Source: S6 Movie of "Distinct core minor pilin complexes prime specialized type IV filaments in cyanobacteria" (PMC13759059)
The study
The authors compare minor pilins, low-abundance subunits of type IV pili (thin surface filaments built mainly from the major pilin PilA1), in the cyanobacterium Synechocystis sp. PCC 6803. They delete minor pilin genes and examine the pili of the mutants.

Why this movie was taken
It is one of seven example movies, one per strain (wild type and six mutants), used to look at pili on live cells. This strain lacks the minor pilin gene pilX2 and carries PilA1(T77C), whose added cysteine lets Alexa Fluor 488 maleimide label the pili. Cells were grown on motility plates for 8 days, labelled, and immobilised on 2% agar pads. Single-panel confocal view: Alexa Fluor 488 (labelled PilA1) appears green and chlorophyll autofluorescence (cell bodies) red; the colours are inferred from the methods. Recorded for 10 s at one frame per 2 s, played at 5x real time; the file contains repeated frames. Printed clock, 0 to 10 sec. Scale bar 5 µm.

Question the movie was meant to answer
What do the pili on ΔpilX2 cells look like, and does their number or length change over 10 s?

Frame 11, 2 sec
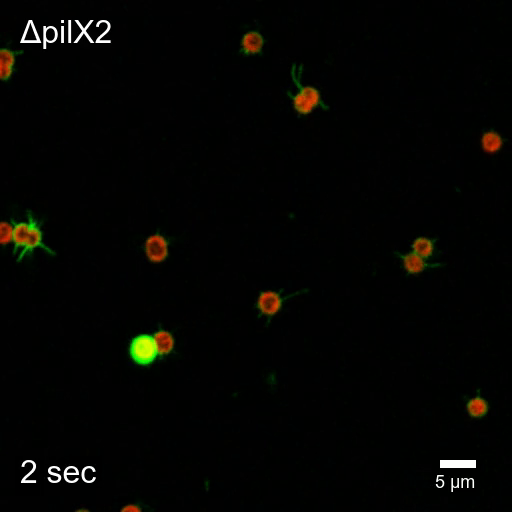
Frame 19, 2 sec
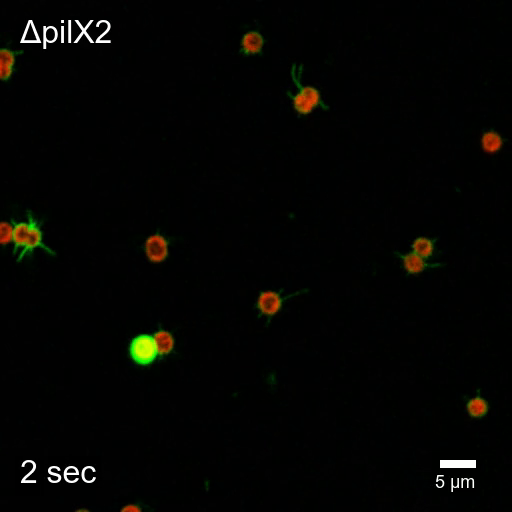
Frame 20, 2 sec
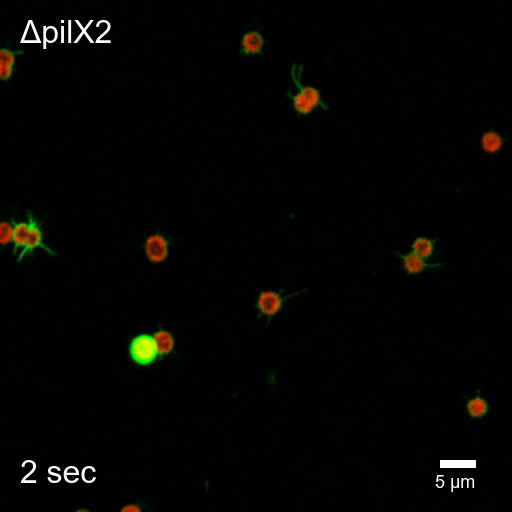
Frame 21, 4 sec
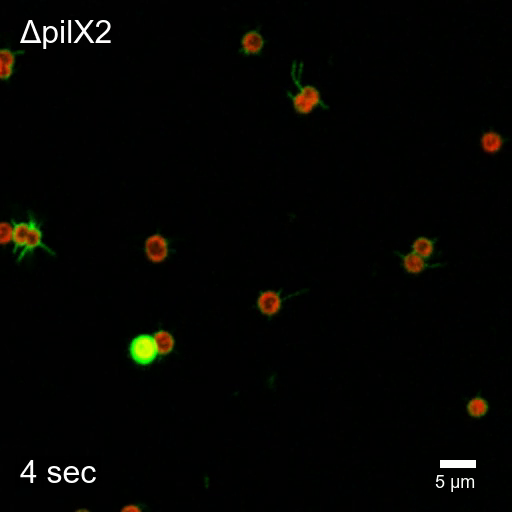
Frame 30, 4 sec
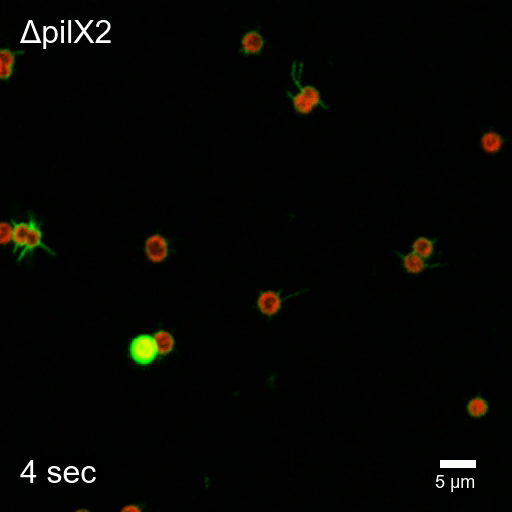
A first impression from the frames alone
Pilus losses cluster on one side of a cell while pili on another side stay. Seen: the upper pair loses two long pili and a short one from one side and keeps a kinked pilus on the other. The central cell loses two neighbouring short pili from its lower side and keeps its long pilus on another side. The touching cells lose a downward pilus and keep the rightward one. Losses point in different directions on different cells and fall in different intervals, which argues against one field-wide focus step or a common flow. Known: PilB1 patches in Synechocystis can sit on one side of a cell and relocate within minutes. Inference: departure of an extension patch or a local retraction signal could clear one sector. Few events are available, so coincidence is possible.

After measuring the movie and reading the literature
Pili vanish singly; one-sided clearing not demonstrated
Some hair-like pili on these bacteria shorten or vanish within ten seconds while others stay, but across six movies the vanishing pili were not reliably grouped on one side of a cell.

The first reader saw three cells or pairs that seemed to lose pili from one side only, and proposed that a patch of extension motor had left or that a local signal cleared a sector. The test that would show this, imaging the motors, cannot be done with these files; the tests that can be run do not support it.

Losses are real. The file contains six exposures and the cells do not move. On the upper pair one long arm shortens through 3.4, 1.9 and 0.8 µm, the other drops to a stub at 10 s, and a short pilus disappears, while the kinked pilus stays. The central cell loses two lower pili and keeps two upper-right ones. Three of the seven events in these units show an intermediate length; four change within one interval.

The one-sidedness holds for two of three units. On the right pair the reader missed a second lost pilus, gone by 2 s, and a retained one lying between the two losses. With about four pili per unit, adjacent losses are common by chance: exact permutation gives 0.25, 0.33 and 0.67, pooled 0.08. A looser list gives 0.03, but the units were chosen for the pattern.

I then classified pili automatically in six movies, wild type and five mutants: 57 lost, 176 kept, ten informative cells. Lost pili on one cell were 95.5° apart against 102.6° expected, p = 0.21; without the main movie p = 0.64. The nearest neighbour of a lost pilus was kept in 31 of 38 cases. The test finds planted sector losses 73% of the time if every cell shows them, 29% if half do. Nine of twelve settings lean towards closeness, one significantly. A strong rule is unlikely; an occasional one is not excluded. The detector found five of seven hand-listed events.

What removes the pili is less certain than I first wrote. Only 18 of 57 losses show an intermediate length, 19 pili appear, 14 flicker and red sharpness falls by up to 13%. Some losses are therefore probably pili leaving the thin optical section. Kept pili do not change length on average, which argues against a field-wide focus step. Retraction as the main cause is an inference, shared by the paper, which calls new pili rare.

The paper counts these changes; the passages read do not analyse position, and Fig 3 itself could not be opened. One-sided PilB1 crescents that relocate within minutes are known, but PilB1 extends pili and the labelled strains had lost phototaxis. The ordinary reading stands: pili are lost singly, and small numbers produce apparent sides.

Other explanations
1. Sector-wide retraction or departure of a PilB1 patch. FOR: PilB1 crescents are one-sided and can relocate within 5 min without directional light; 2 of 3 units look one-sided. AGAINST: the third does not; no significant clustering in 10 informative cells; PilB1 is the extension motor and was not imaged; the labelled strains do not phototax. About 10%.
2. Pili swinging or sinking out of the section, or detaching. FOR: one plane; 39 of 57 losses sudden, 19 gains, 14 flickers. AGAINST: only 2 of 19 gains are within 45° of a loss, so sideways swinging in plane is not the rule; 3 of 7 hand events are graded. About 25% as the main cause; probable for some events.
3. Field focus step, flow, drift or bleaching. FOR: red sharpness drops 2-13%. AGAINST: fixed centroids, kept lengths unchanged, about 1% green loss, losses spread over all intervals. Under 5% as the main cause.
4. The two arms on one base in the upper pair may be one bundle, so its three events are not independent. About 40% as an added factor; it only weakens the clustering claim.

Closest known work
Nearest opened: PMC13759059 (source, by passages): the same movies, retraction counted per cell; no angular analysis found. What is left as new is only a negative: no significant angular clustering of losses in 10 informative cells.
PMC12288463 (review, opened by passages): pili thought uniformly distributed on Synechocystis, one-sided activity by PilB relocation; about the extension motor and movement, not loss positions.
PMC4758948 (eLife 2016, opened by passages): PilB1-GFP crescents relocate randomly, often within 5 min, without directional light; local inactivation model. Motor not pili, minutes not seconds, motile cells.
PMC7690835 (review, opened by passages): pili all round the cell, PilB1 localised in the direction of movement. It cites Nakane and Nishizaka 2017 and Schuergers 2015; neither turned up in my searches and I read neither.
PMC9596432 (abstract opening only, not opened): long-axis line of pili in Acinetobacter; positioning, not loss.

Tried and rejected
Drift and bleaching rejected; a focus step rejected as the general cause, though sharpness falls slightly. Repeated frames collapsed to six exposures. Temporal clustering p = 0.18. Common loss direction in the main movie: resultant 0.50 for 7 events, not significant by the usual Rayleigh approximation (inference). Parameter sweep: one of 12 below 0.05, on 4 cells. The claim that most losses are visibly graded was tested and failed (18 of 57), and is withdrawn. The central long pilus length trace wanders (4.3 to 0.7 to 2.8 µm) because its signal is near the threshold; the pictures show it throughout, so it is not used. ΔpilA7-8 movie not opened (limit of five).

